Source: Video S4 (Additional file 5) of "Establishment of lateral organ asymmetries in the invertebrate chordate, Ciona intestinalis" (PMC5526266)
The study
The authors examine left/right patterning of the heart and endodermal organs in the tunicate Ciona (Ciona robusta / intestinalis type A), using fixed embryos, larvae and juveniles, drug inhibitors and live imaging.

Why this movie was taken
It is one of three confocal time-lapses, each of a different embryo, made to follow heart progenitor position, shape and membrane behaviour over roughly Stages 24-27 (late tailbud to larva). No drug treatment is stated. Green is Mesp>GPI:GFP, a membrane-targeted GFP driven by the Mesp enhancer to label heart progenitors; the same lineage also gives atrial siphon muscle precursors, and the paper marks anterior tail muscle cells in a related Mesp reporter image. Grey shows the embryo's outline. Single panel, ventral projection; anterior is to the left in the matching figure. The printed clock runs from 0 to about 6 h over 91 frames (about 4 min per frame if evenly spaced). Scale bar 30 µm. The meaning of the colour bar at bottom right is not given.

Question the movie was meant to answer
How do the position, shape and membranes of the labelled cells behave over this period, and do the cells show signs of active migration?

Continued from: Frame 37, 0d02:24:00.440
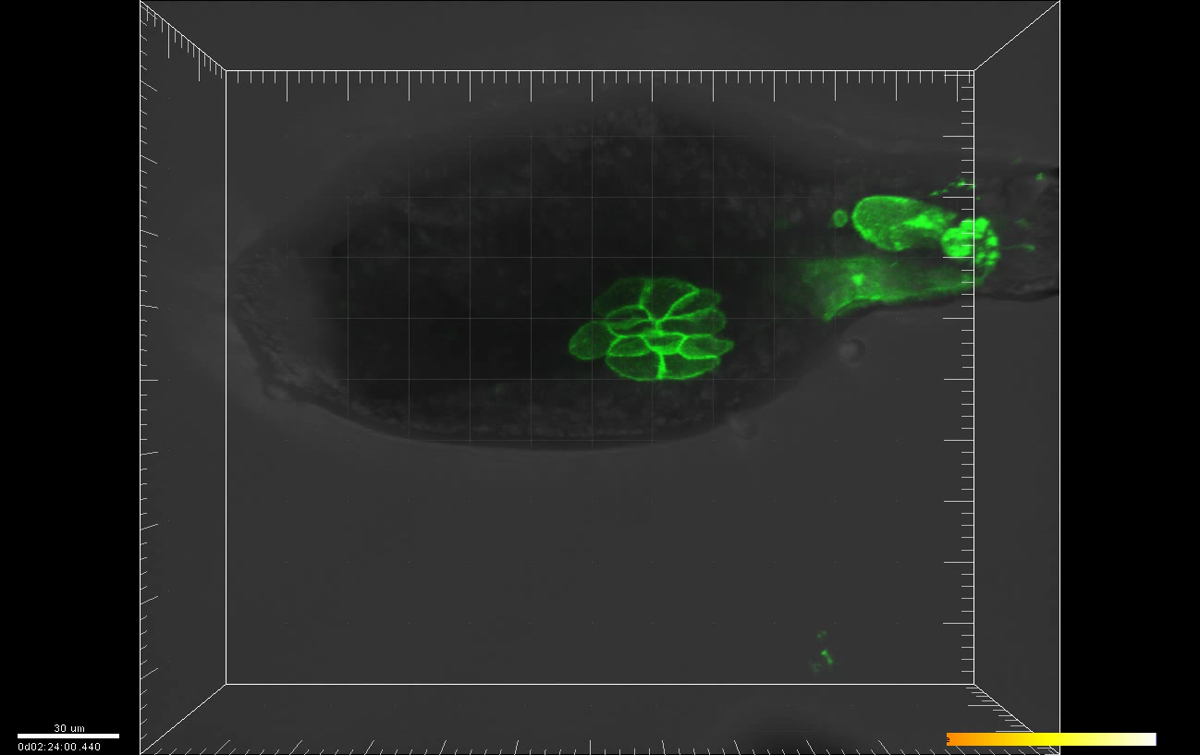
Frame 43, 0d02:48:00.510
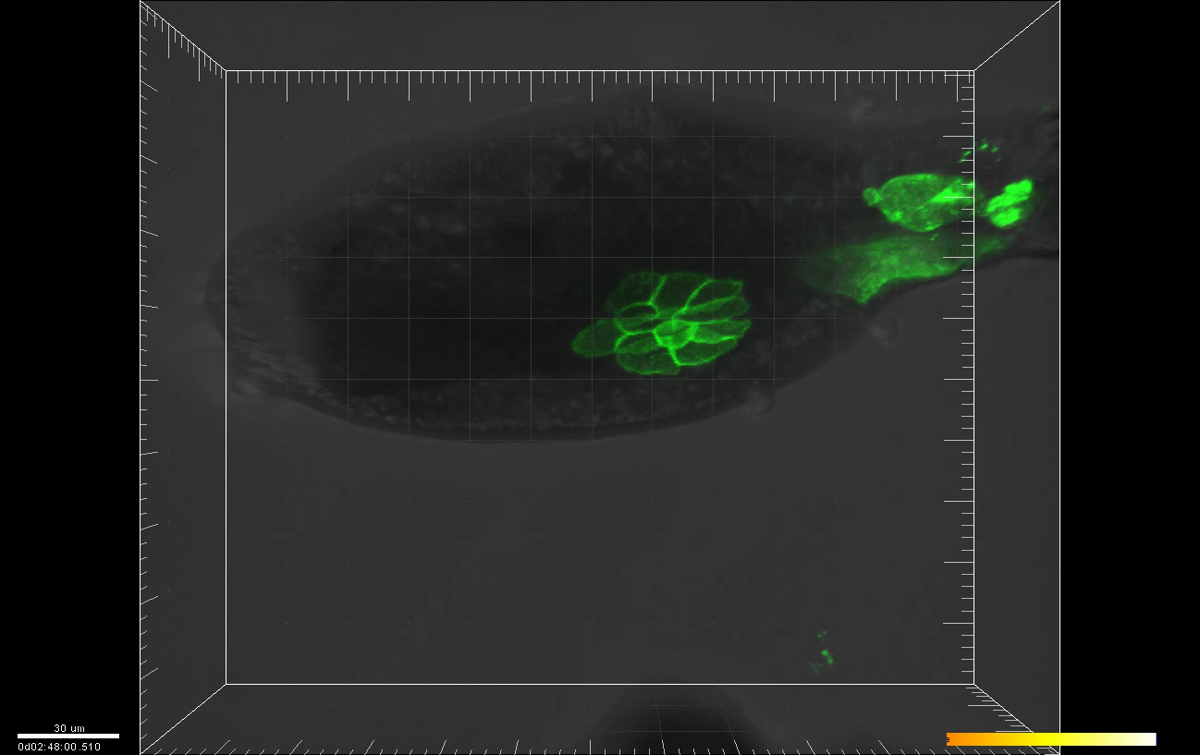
The heart-lineage cells are still being drawn out along a lengthening trunk, but more slowly, and they no longer narrow. Over 24 minutes the cluster grows from about 48 to 52 µm long, while its width stays near 30 µm. The trunk's front advances about 7 µm and the nearest tail muscle shifts back about 7-10 µm, yet the leading heart cell holds its place. Axial extension of the body therefore probably accounts for much of this stretch. The lead cell becomes oblong with a broader base and a smooth edge, again without crawling protrusions.

The two lateral halves also slide slightly past each other, tilting the contacts between them. The flat midline cell widens back into a polygon, so its squeezing was reversible and was probably not progressive junction shortening; a roll could contribute.

The fragmented tail cell separates fully from the intact muscle and breaks into elongated pieces, while the small sphere touches that muscle again.

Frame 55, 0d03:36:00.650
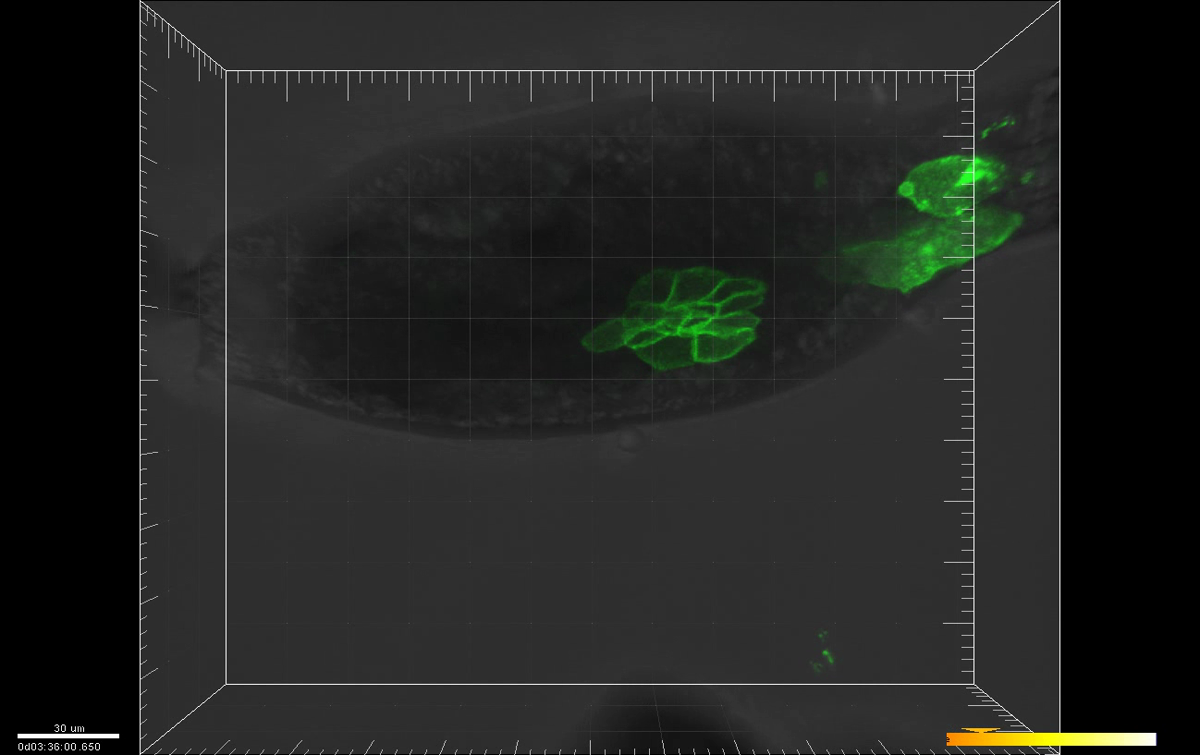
The heart-lineage cells have stopped elongating as a group but still rearrange inside it. Over 48 minutes the cluster stays about 53-54 µm long and 30 µm wide, while the nearest tail muscle draws steadily back 10-12 µm and the trunk tip pushes forward. The gap between heart cells and muscle widens from about 34 to 40 µm, so body extension no longer stretches the cluster, which weakens my earlier view that it drove most of the lengthening.

The midline polygonal cell shrinks gradually among flattened neighbours, through apparent junction shortening, sinking or tilt. The lead cell tapers from an oblong into a pointed wedge from about 2:56 to 3:32. Its tip could be a small forward protrusion or a corner under tension, but it gains no ground. By 3:36 the point has shortened by about 3 µm while the cell's base holds its place, so the cell is drawing in its tip rather than crawling.

The trunk tip now carries pointed projections, probably growing adhesive papillae. The fragmented tail cell mostly disappears at the edge of the imaged volume, so its loss need not mean clearance. The small sphere remains attached to the intact muscle, and a second, fainter spot becomes visible ahead of it by about 3:04.

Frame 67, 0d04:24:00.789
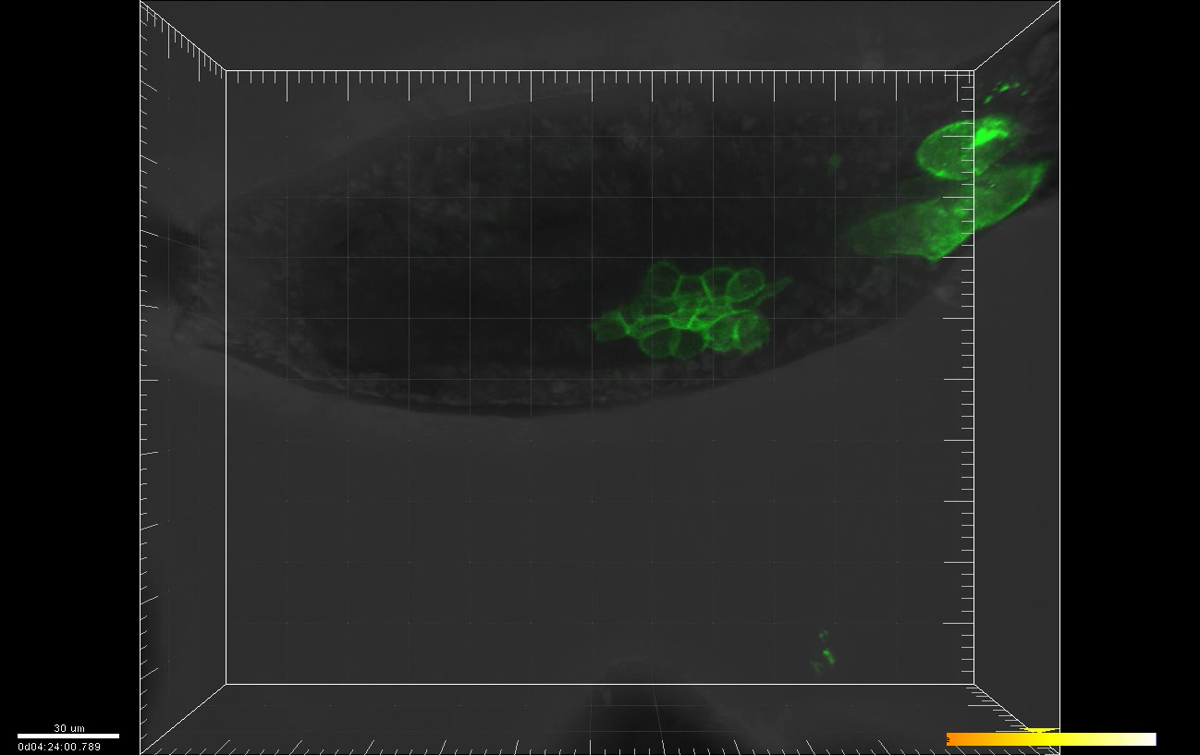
The heart-lineage cells go through another staggered round of division, and the group repacks as more, smaller cells. The lead cell rounds up at 3:44 and by 3:48 is a smaller, irregular cell with a bright new contact and a small cell behind it, so it has probably divided. The large lateral cells follow. By 4:08 the rear one on one flank stands out as a smooth sphere and is split by a sharp contact by 4:16. Its front neighbour becomes two cells between 4:04 and 4:12, and the large cells of the opposite flank round up and are replaced by a row of smaller ones. If these lateral cells are siphon muscle founders, this would fit the four precursors per side known slightly later (PMC5809146).

The cluster body stays about 53 µm long and 29 µm wide, so division adds cells without spreading the group. The smaller lead cell repeatedly extends a faint forward point between about 3:52 and 4:24 and draws it back, possibly a brief protrusion, yet it ends about 3 µm farther back. From about 3:48 a thin point also extends tailward from a rear edge and persists. It could be a true protrusion, a stretched cell or a deeper cell coming into view.

The tail muscle swings sideways about 10 µm while the cluster barely shifts, fitting a bend or roll. The small sphere detaches from the muscle at 3:44 and is last seen at 4:04, its fate unresolved; the separate, fainter spot ahead of it remains.

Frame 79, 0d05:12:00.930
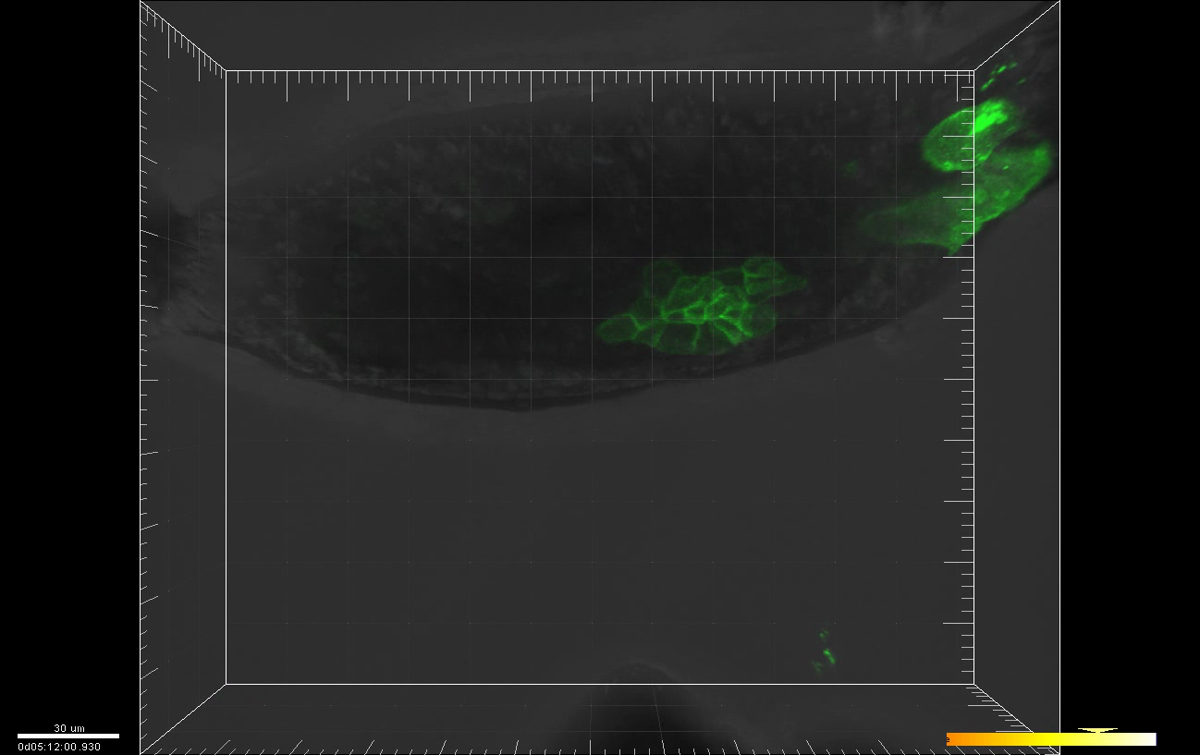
The heart-lineage cells are still dividing in a staggered way and then settling into a tighter, more polarised packing. At 4:28 a rear lateral cell on the flank nearer the tailward point swells into a bright round outline, and by 4:32 it is two small cells, the clearest split of this interval. At 4:48 a smooth ring stands out at the rear of the other flank, which had divided earlier, and by 4:56 a curved contact crosses its position; this could be a further division or cells overlapping in depth. By 5:12 narrow, wedge-like cells fan out from the midline there. The reporter stands out on these inner contacts while outlines along the opposite flank dim, either because adhesion gathers membranes centrally or because flank cells tilt or sink.

The lead cell fills out from an angular tip to a smooth, rounded lobe without advancing, so it still shows no crawling. The tailward point persists and broadens into a tapered cell reaching about 4-5 µm farther back, while the tail muscle shifts back about 3 µm. That favours a real, stretched cell, although slow rearward extension remains possible.

The faint spot ahead of the muscle dims but stays visible.

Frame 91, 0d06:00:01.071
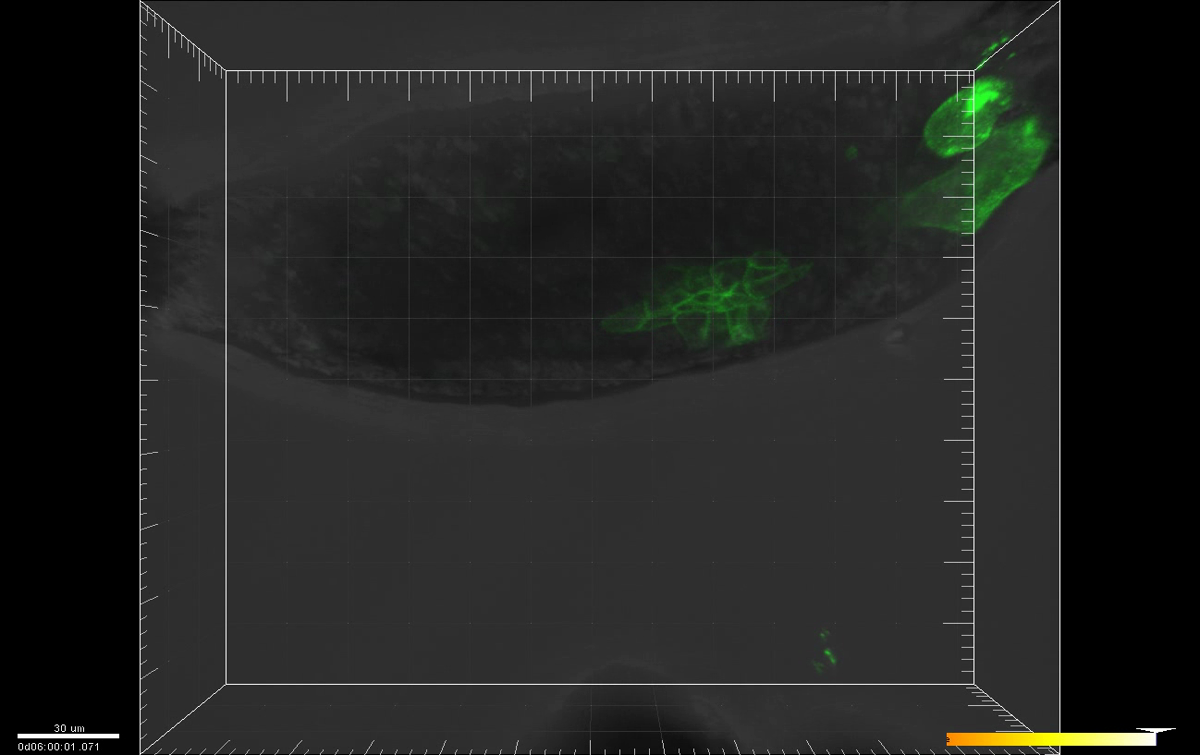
The heart-lineage cells are being remodelled into a slimmer, tapered group while staying in place. Over 48 minutes the group keeps its length of about 61-62 µm, including the tailward point, and its width of about 28-29 µm. The lead cell narrows from a rounded lobe to a smooth wedge without advancing, and the rear lateral cells flatten along the body axis. The wedge-like fan breaks into smaller, irregular contacts, but no rounding-and-splitting sequence is clear, so repacking of earlier daughters is the safer reading. Outer outlines fade more than the inner contacts; cells may be tilting or sinking, and bleaching could contribute.

The tailward point persists but gains only about 2 µm, which suggests a tapered, anchored cell rather than a crawling front. The tail muscle swings sideways steadily by about 6 µm and the cluster by only about 2 µm, so bending continues. The separate faint spot ahead of the muscle remains visible.

Across six hours, division, rearrangement and reshaping of the body explain more than active migration. The exceptions worth checking are the lead cell's brief points and the lasting tailward taper, and fine protrusions could be missed.

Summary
Membrane GFP follows Mesp-lineage cells after their known trunk migration. At 0:00 about eight already bridge the ventral midline, large cells lateral and small ones medial; anterior tail muscle lies behind. They hold together and remodel in place.

- 0:00-1:08: The cells adjust contacts without leaving their site.
- 1:16-1:36: The four large lateral cells divide unequally, one flank first, each placing a small daughter medially. This matches the known split into second heart precursors and siphon muscle founders (PMC5809146). The group spans about 43 µm across.
- 1:36-3:36: The group turns from a transverse band into an axial one, about 53 µm long and 30 µm wide, as the trunk slims and lengthens, most sharply after 2:04. A roll may exaggerate the narrowing but would not lengthen the group.
- 3:44-5:12: The lead cell, then the large lateral cells, probably divide; the clearest splits are at 4:08-4:16 and 4:28-4:32.
- 5:12-6:00: The group becomes slimmer, with a smooth front wedge and a tapered rear cell, while the reporter dims.

Meanwhile the trunk tip acquires probable papillae, and the tail base moves back and swings sideways.

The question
The movie answers this partly. The cells stay in the rear trunk, change from a transverse group (0:00, 1:32) to an elongated one (2:12, 3:36), and end tapered with many small contacts (6:00). The lead cell gains no ground: while the trunk tip advances, its front edge holds its place and later draws back. It does form a pointed tip at 2:56-3:32 and brief faint points around 3:52-4:24, none of which leads to an advance. The rear point, seen from about 3:48, is the best candidate for a lasting protrusion, but a stretched cell fits as well. I therefore see no convincing active migration. The study's captions for the other two embryos likewise report no consistent protrusive activity, and link later protrusions to atrial siphon muscle precursors; the pointed cells here cannot be assigned that fate from this reporter. By the end the group lies clearly nearer one flank, which could be a true lateral shift or a rolled embryo. Depth lost in projection and four-minute sampling mean that slow rearrangement or fine protrusions cannot be excluded.

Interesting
1. Transverse-to-axial remodelling (1:36-3:36). It resembles convergent extension. In another of the study's embryos the group also elongates just as the trunk slims, so stretching by the body is a strong candidate. Confidence is high for the lengthening and low for cells intercalating across the midline. Tracking nuclei in 3D with trunk landmarks would separate stretch, intercalation and roll; planar polarity or myosin inhibition would test mechanism.

2. One forward cell, one rear taper. From 2:12 a single cell leads, and later another tapers tailward. A companion embryo also ends with one forward cell and a rear taper, so this is probably not an accident of one embryo. It could reflect uneven packing where the two sides meet, early siphon muscle behaviour, or a left/right bias. Confidence is high that the outline is uneven, but very low that it is left/right. Side-specific and siphon-muscle-specific labels across many embryos, with Nodal signalling inhibited in some, would test this.

3. Tail-cell fragmentation. A clumped tail cell on one side breaks up without recovery, probably by death from reporter load, light or mosaic damage, or perhaps by normal loss. A companion embryo has labelled fragments on both sides of its tail base from the start, so this is not unique. Confidence is moderate for ill health and low for cause. Caspase staining and unimaged controls would help. Two small labelled objects lie near the muscle: a bright sphere that detaches at 3:44 and is lost after 4:04, and a fainter spot that remains; their origin is unresolved.

